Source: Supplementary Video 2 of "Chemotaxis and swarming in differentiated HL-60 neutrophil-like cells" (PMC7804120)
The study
The authors compare primary human neutrophils with neutrophil-like cells made by differentiating the HL-60 leukaemia line, using microfluidic migration channels and glass slides patterned with clusters of zymosan (yeast cell wall) particles.

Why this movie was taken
It is the primary-cell reference for the zymosan assay. Neutrophils isolated from healthy donor blood were loaded at 2.5 x 10^6 cells/mL, with no drug treatment. Blue is Hoechst, which stains nuclei; the zymosan is not shown in a colour of its own. One field holds four zymosan spots, said to be 140 µm in diameter and 500 µm apart (the methods figure says 1 mm); the caption says broken red circles mark them. Red text is added by the authors. The printed clock runs from 00:00:00 to 03:00:00 h. Printed scale bar 50 µm; it does not fit the stated spacing well, so treat distances with caution.

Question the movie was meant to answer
How do primary neutrophils move and distribute themselves relative to the zymosan spots over time?

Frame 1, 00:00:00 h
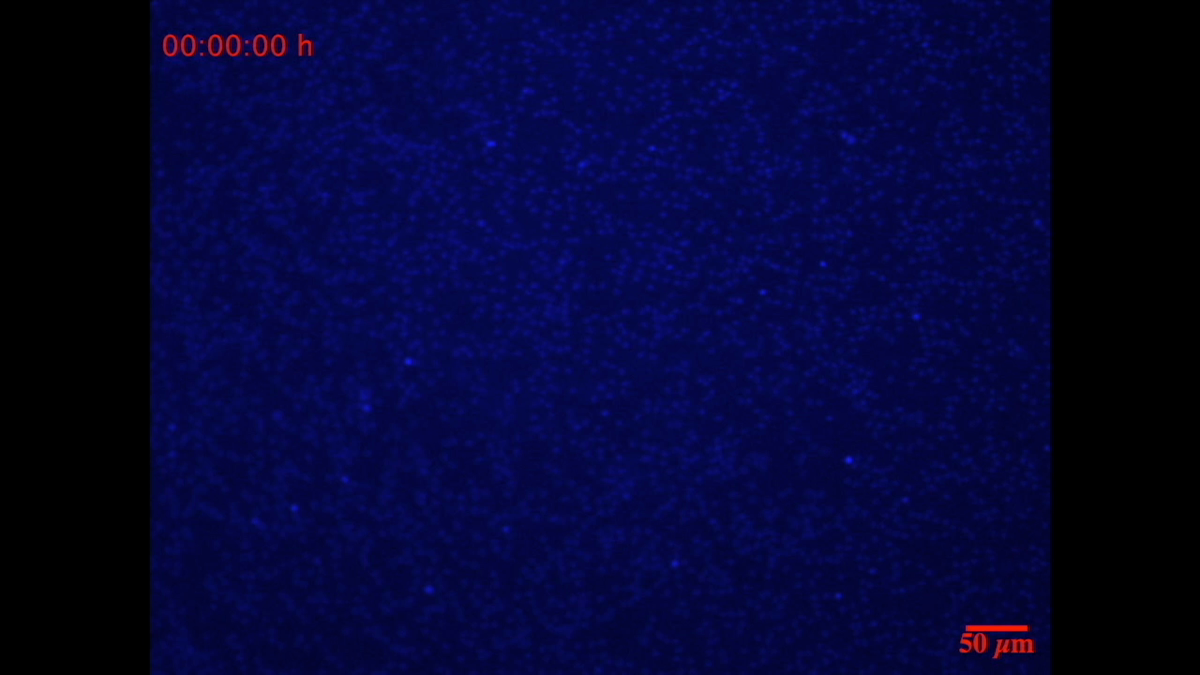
Primary human neutrophils have settled over a surface carrying four patches of immobilised zymosan, a target too large for one cell to engulf. From other work, neutrophils recognise yeast wall β-glucan through Dectin-1 and, especially once complement coats it, through the integrin CR3. Contact triggers adhesion, attempted phagocytosis and an oxidative burst. Engaged cells also release leukotriene B4 and chemokines such as CXCL8, and neighbours that sense LTB4 crawl in and release more. This relay, called swarming, lets a few early contacts recruit a crowd, until stop signals and receptor desensitisation limit it. The experiment asks whether, where and how fast that happens in healthy donor cells, as the standard for HL-60-derived cells.

At time zero the population looks unrecruited: Hoechst-stained nuclei lie scattered as a near-even carpet, with only random small gaps and chains, and no dense cluster betrays a zymosan spot. No circles are drawn yet, so the targets cannot be placed. The few much brighter nuclei are probably dying cells with condensed or more dye-permeable chromatin, or small clumps; they are too sparse and irregular to be swarms. Hoechst shows only nuclear position, so receptor engagement or signalling could already have begun unseen.

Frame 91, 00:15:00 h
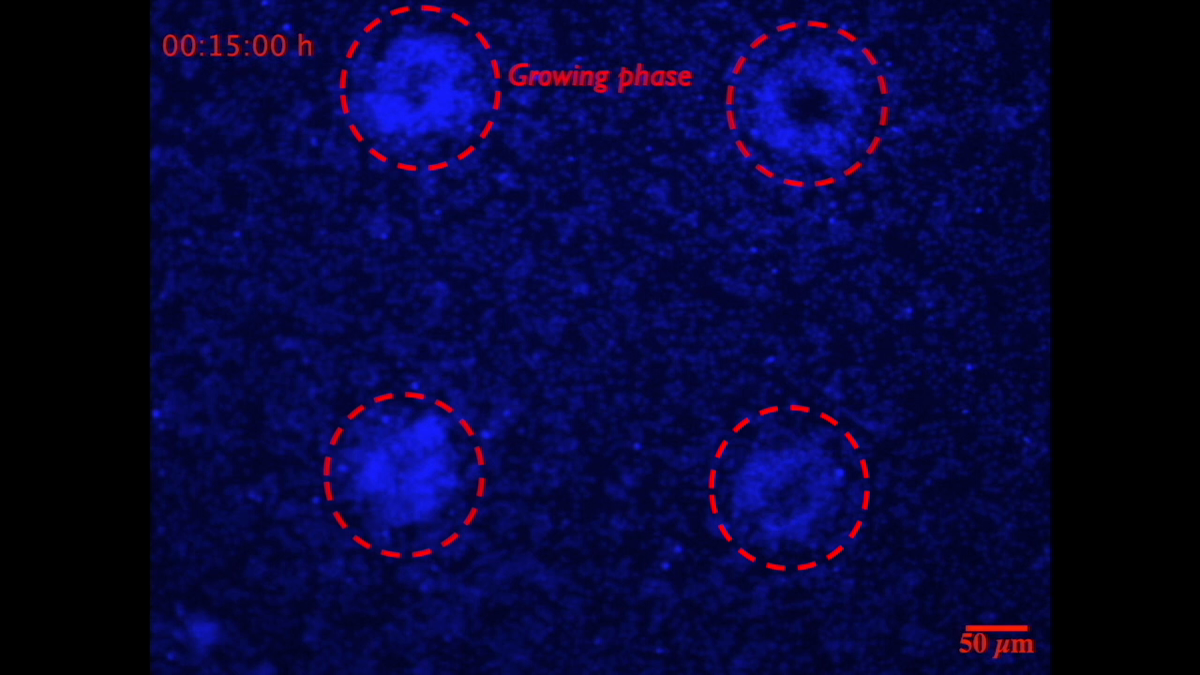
Neutrophils have switched from scattered scouting to collective recruitment. At 5 minutes the nuclei still show no clear excess on the targets, although about a third more are resolved than at time zero, so cells were probably still settling and part of the lag may be settling time. By 10 minutes patchy groups occupy all four targets, and by 15 minutes these are dense swarms, so a lag gives way to fast growth. That timing fits early contacts starting an LTB4 relay, though Hoechst cannot separate this from each cell responding directly to zymosan.

The early groups are loose and mostly peripheral, then pack into tighter masses. Incoming cells probably catch on the rim first, then crowd inward and stack, which would raise the nuclear signal. The swarms are out of step: the two on one side are dense and nearly filled, while on the other side one is a ring around an empty centre and its neighbour is fainter. The late side does not look short of neutrophils before recruitment, so a difference in zymosan density or coating is a likelier guess than local cell supply.

Between targets the carpet has become clumpier and gapped, and hardly any nucleus keeps its place from one five-minute image to the next, so the whole population is on the move. A small off-target cluster may sit on stray zymosan. Overall contrast also rises, so brightness is not a cell count.

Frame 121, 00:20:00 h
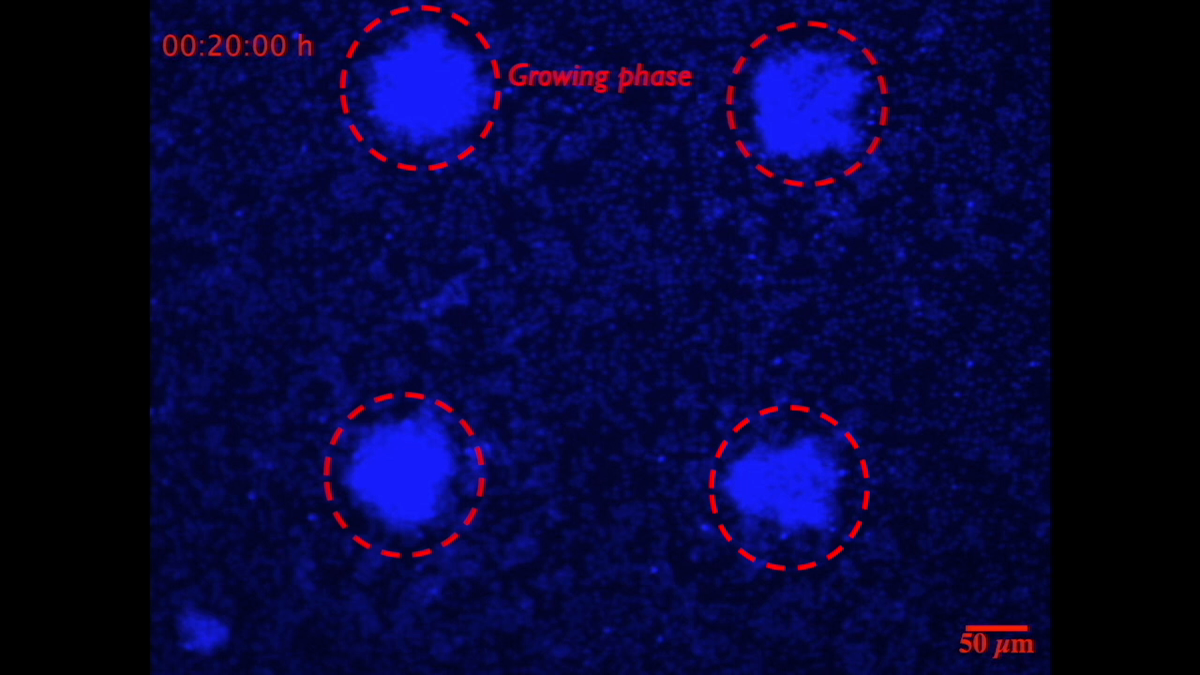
The swarms are now consolidating: neutrophils fill and thicken all four clusters within five minutes, while the clusters' outlines barely widen. The ring closes over its empty centre and its faint neighbour becomes a dense, lobed mass, so the two laggards nearly catch up. Their lag therefore looks like a later start rather than a target that cannot recruit. Closure supports the earlier idea that cells gather at the rim and then crowd inward, perhaps climbing over one another.

The carpet does not brighten in step, so the Hoechst rise on the targets is mostly real accumulation, though saturation now hides how many cells are stacked. Swarm edges are sharper, with sparser nuclei just outside, which suggests nearby cells have been drawn in. Farther out, many neutrophils remain, so supply is not exhausted. At typical crawling speeds of about 10–20 µm/min, mainly near neighbours could arrive in this time. The off-target cluster also recruits: it enlarges and brightens markedly while staying loose and lobed, consistent with a genuine small swarm.

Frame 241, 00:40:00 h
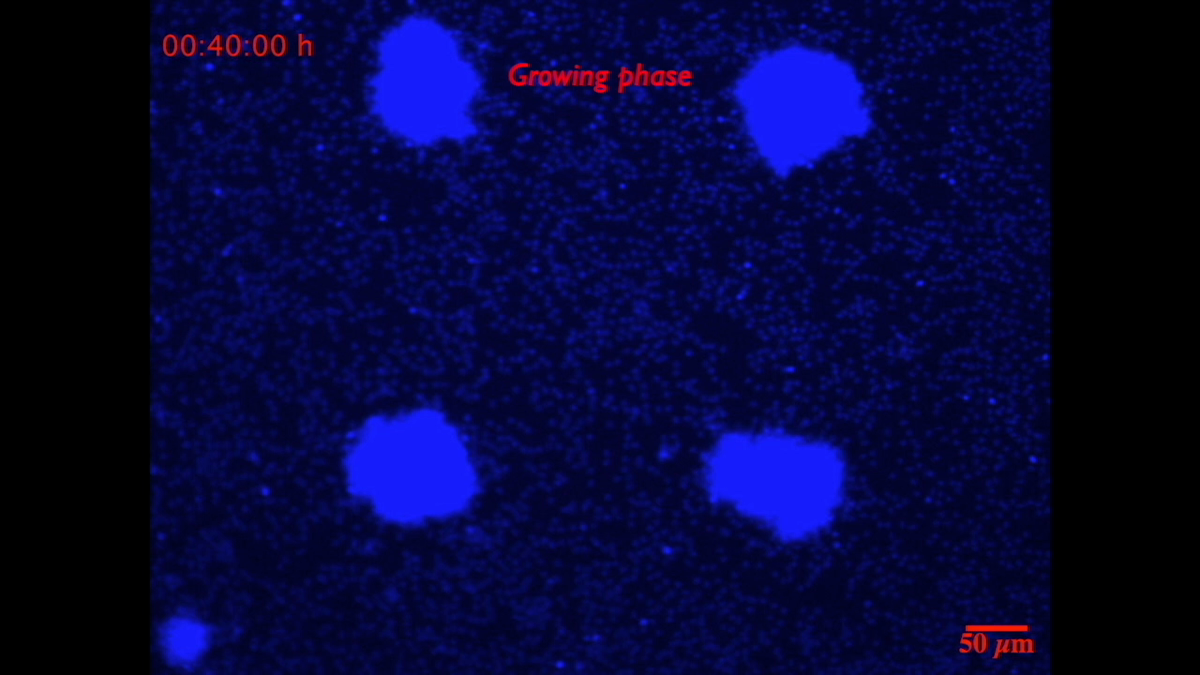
The swarms are still recruiting, but they now spread outward as well as fill in. Neutrophils pack every target into a solid mass by about 30 minutes, and the outlines then broaden modestly, more slowly than in the first burst; the summed footprint is about a third larger than at 20 minutes and gains almost nothing in the last five. The late starters have caught up: the former ring is now among the largest swarms. With the Hoechst signal saturated, only footprint can be compared, so further stacking would be hidden.

The masses keep changing shape, with lobes, corners and a tapering tip. Small groups probably join at particular points while adhesive, contractile cells pull the aggregate together. The off-target cluster recruits on the same schedule at smaller scale: its footprint grows by half or more by about 30–35 minutes, then holds while it rounds from a loose, lobed group into a compact ball, which favours cohesion.

Between targets, transient clumps break up into single nuclei. Depletion is local: nuclei thin out in the zone just outside the swarms, while their density midway between targets stays about the same. The swarms therefore draw mainly on near neighbours, and many neutrophils remain outside. Limited signal range or desensitisation could explain this.

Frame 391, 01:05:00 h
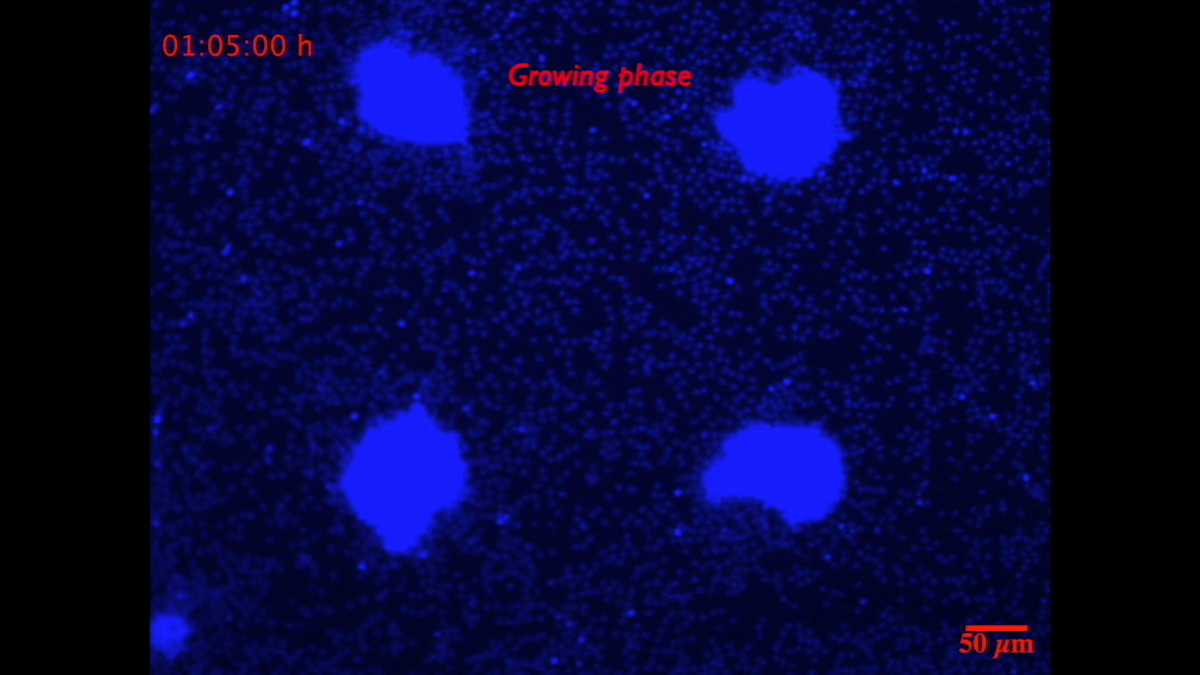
The swarms have probably passed from net expansion into turnover and remodelling: neutrophils keep reshaping every mass, but the summed footprint has been flat since 40 minutes. The former ring loses its tapering tip and contracts within five minutes, then stays below its earlier size and shifts sideways. The swarm nearest the off-target cluster lengthens in one direction. The former faint laggard draws out a side arm and then partly retracts it, leaving a crescent with a deepening notch. Each changes differently while scattered bright nuclei hold position, which argues against drift and fits cohesive, contractile aggregates whose cells pull on one another and shift over the zymosan. Saturated Hoechst still hides any stacking, so the authors' "Growing phase" label is not excluded.

Dim, loose nuclei now fringe most swarms and occupy the notch, in the zone that had been cleared at 40 minutes. These may be late arrivals, or neutrophils loosening from the edge; without tracks, direction is unknown. Far from the swarms a minority of nuclei, roughly one in seven, now keep their place over five minutes, where almost none did at 20 minutes, so some neutrophils are beginning to stop. The off-target cluster slides toward the edge of the field, which may cut some of it off by the end, so its apparent shrinkage is uncertain evidence of shedding. The carpet stays populated, so weaker recruitment, rather than lack of cells, probably limits growth.

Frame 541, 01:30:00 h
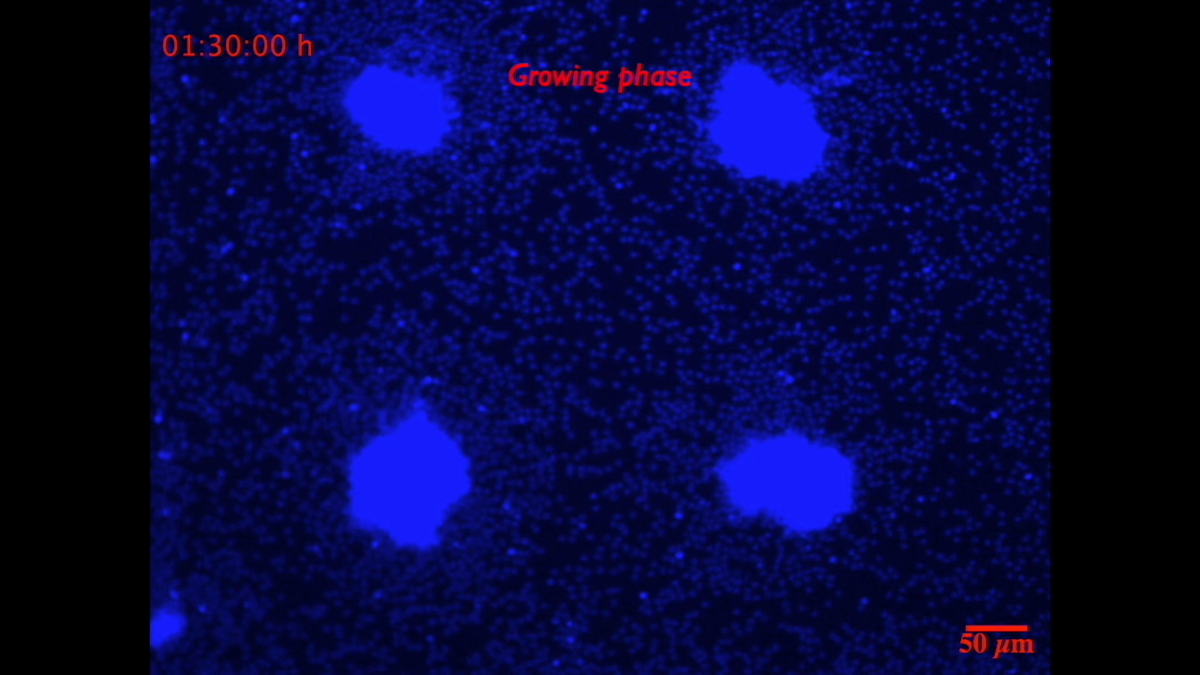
The swarms are now holding or losing ground: neutrophils keep compacting and remodelling each mass without a shared gain in footprint. The swarm that filled early on the side away from the off-target cluster loses roughly a fifth of its dense footprint, and loose nuclei occupy the margin it vacated and thicken around it. That pattern suggests neutrophils loosening from the edge, though compaction of the core with late arrivals stalled outside would look similar. The other swarms gain haloes without a comparable loss, so shedding alone is unlikely to explain them all.

The crescent-shaped swarm pulls in its side arm within five to ten minutes and rounds into a compact oval by about 1:20. The former ring pushes out a point and loses it again within about ten minutes, while a small group lingers just off its opposite edge. Several scattered bright nuclei stay in place throughout, so stage drift cannot explain this; it also fits their being non-motile, probably dying cells.

Looser haloes now surround the targets, and their nuclei still change position between images, whereas about a third of those far from any swarm now hold still. Attraction therefore probably persists near the swarms but no longer drives tight packing. In mouse tissue, GRK2-dependent desensitisation to LTB4 limits swarms (PMC9038224); here that is a guess. The "Growing phase" label fits only if hidden stacking continues.

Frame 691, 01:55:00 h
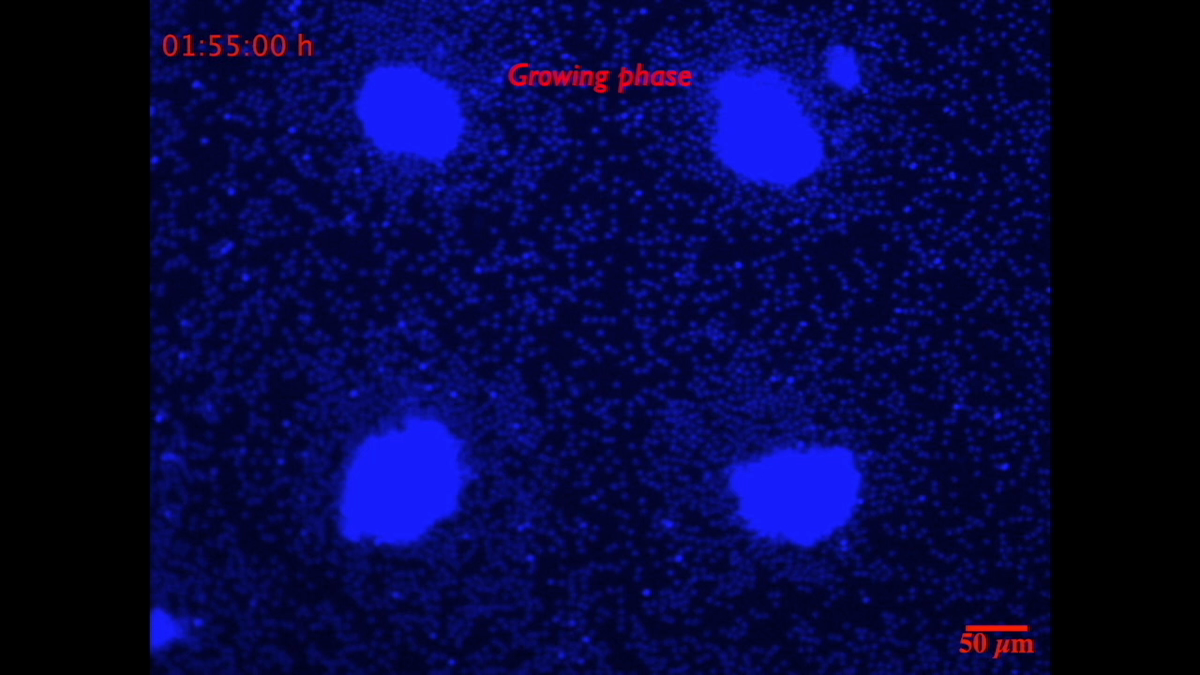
Neutrophils are now organising a second, smaller aggregate beside one of the swarms, while no main swarm shows lasting outward growth. The loose group that had lingered at that swarm's margin thickens within five minutes and looks briefly joined to it. By 1:40 it is a bright separate mass, and it stays nearby through changing gaps, ending compact and distinct. It may be a fragment that pinched off, or neutrophils clustering around displaced zymosan or a dying cell and starting their own local LTB4 relay. Its late appearance makes a fixed stray particle alone less likely.

The parent swarm's halo thickens and its outer margin grades into dim nuclei, probably cells loosening, though late arrivals would look alike. The other swarms keep remodelling: one rounds up, another loses its pointed tip and bulges elsewhere. Beside the swarm that had rounded up from a crescent, the halo stays dense without clearly thickening. Motility now differs by place: almost half of the nuclei far from swarms keep their position over five minutes, but only about one in ten of those in the haloes. Recruitment and cohesion therefore seem to persist near the targets, but they redistribute cells more than they enlarge the swarms.

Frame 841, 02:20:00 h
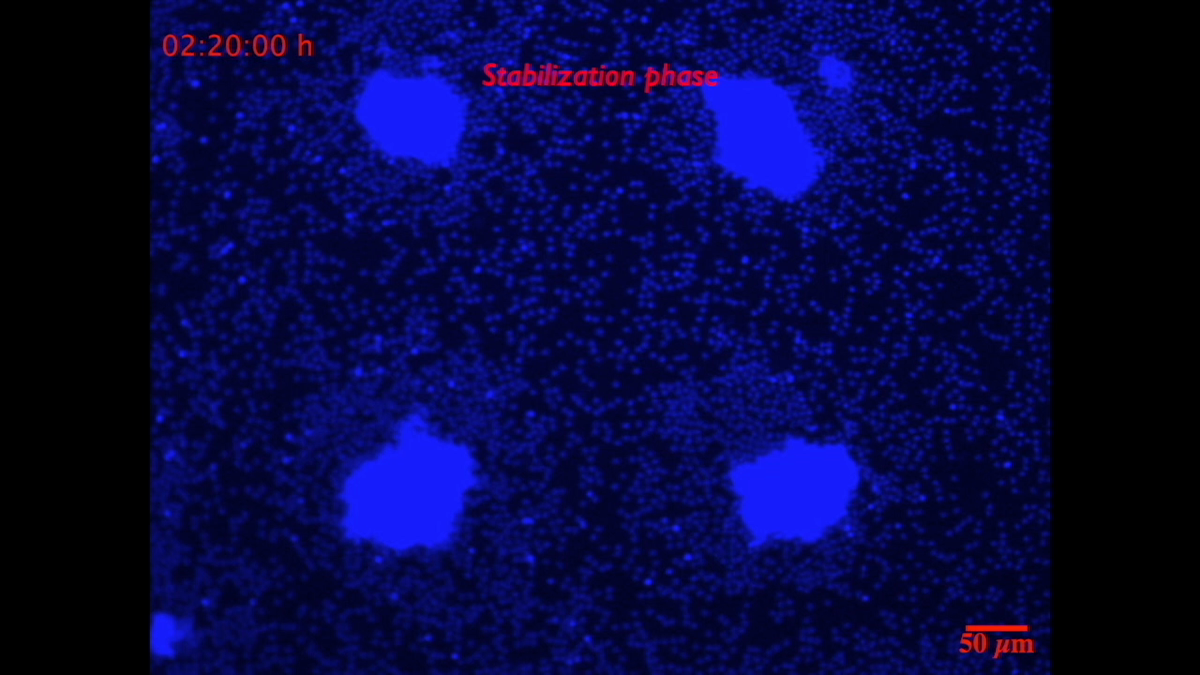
The swarms now hold a rough balance, with neutrophils probably joining and leaving at similar rates while contractile cells keep reshaping each mass. The authors' change to "Stabilization phase" at 2:00 matches no abrupt event, as footprints had already levelled off earlier, though saturated Hoechst could hide slow stacking.

The swarm nearest the off-target cluster draws out a narrow tip within five minutes and keeps it for twenty, ending as a small knob while its main body rounds and widens. Dim nuclei fill the halo beyond the tip, so neutrophils may be streaming in or peeling away there. The satellite aggregate shrinks by about a fifth but remains a bright, compact mass beside its parent swarm, which narrows and lengthens. Some of its cells may have left or rejoined the parent, but local cohesion still holds the rest.

Haloes persist, and most of their nuclei still change place between images, so motile neutrophils remain available near the targets. Farther out, about half now hold position over five minutes. Spent attractant gradients, firm adhesion or exhaustion could each stop them; the movie cannot say which. In other work human swarms make lipoxin A4, a candidate stop signal (PMC9038224); its role here is a guess.

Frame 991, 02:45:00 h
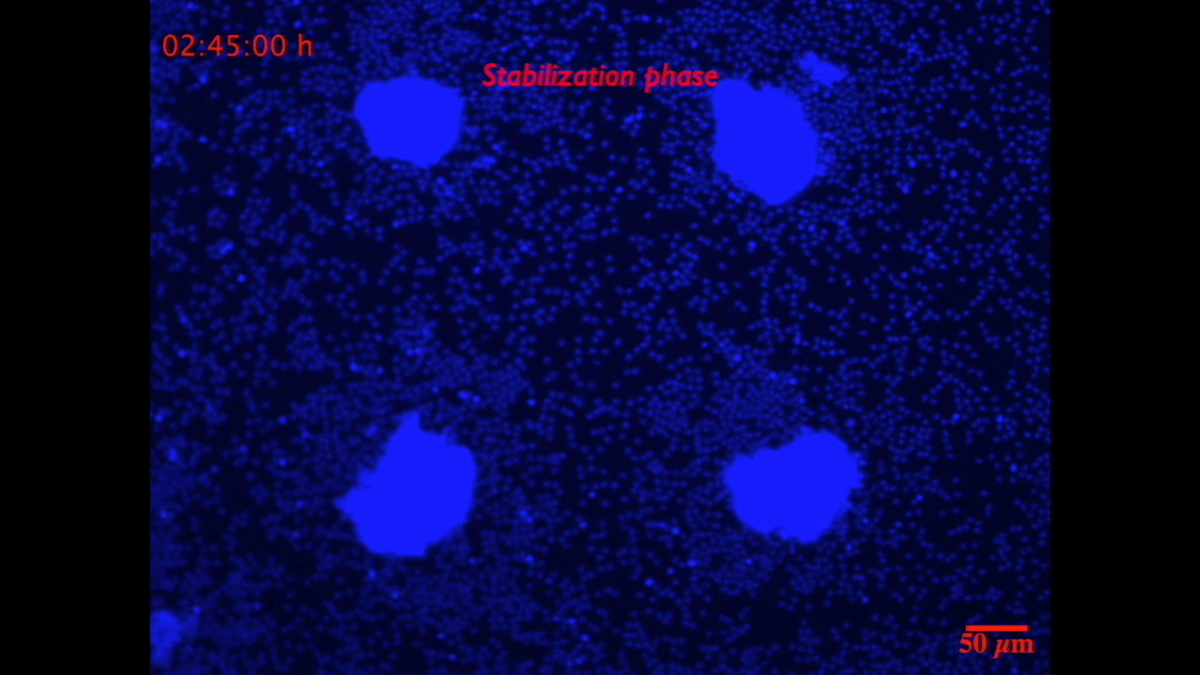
The swarms remain in dynamic balance: neutrophils keep rearranging within each mass, but no main footprint shows sustained growth or collapse. The satellite's parent swarm changes from an oblique oblong to a broader body with a narrow end, while the swarm nearest the off-target cluster keeps its tip and ends with a second point on its flank. Such local reshaping fits continued adhesion and contractile pulling, with cell exchange at the edge probable but untracked.

The satellite loosens and changes outline by about 2:30, then ends as a flattened, still bright group. Local cohesion, perhaps with continued signalling, keeps it together. The off-target cluster instead dims and frays over the interval, consistent with cells dispersing from a small stimulus, although the field edge may hide some of it. Dense haloes persist without enlarging the swarms. Their nuclei are also beginning to settle: about a quarter now keep their place over five minutes, against about 60% of those far away, so movement is fading from the outer carpet inward, though neutrophils nearest the swarms remain the most mobile.

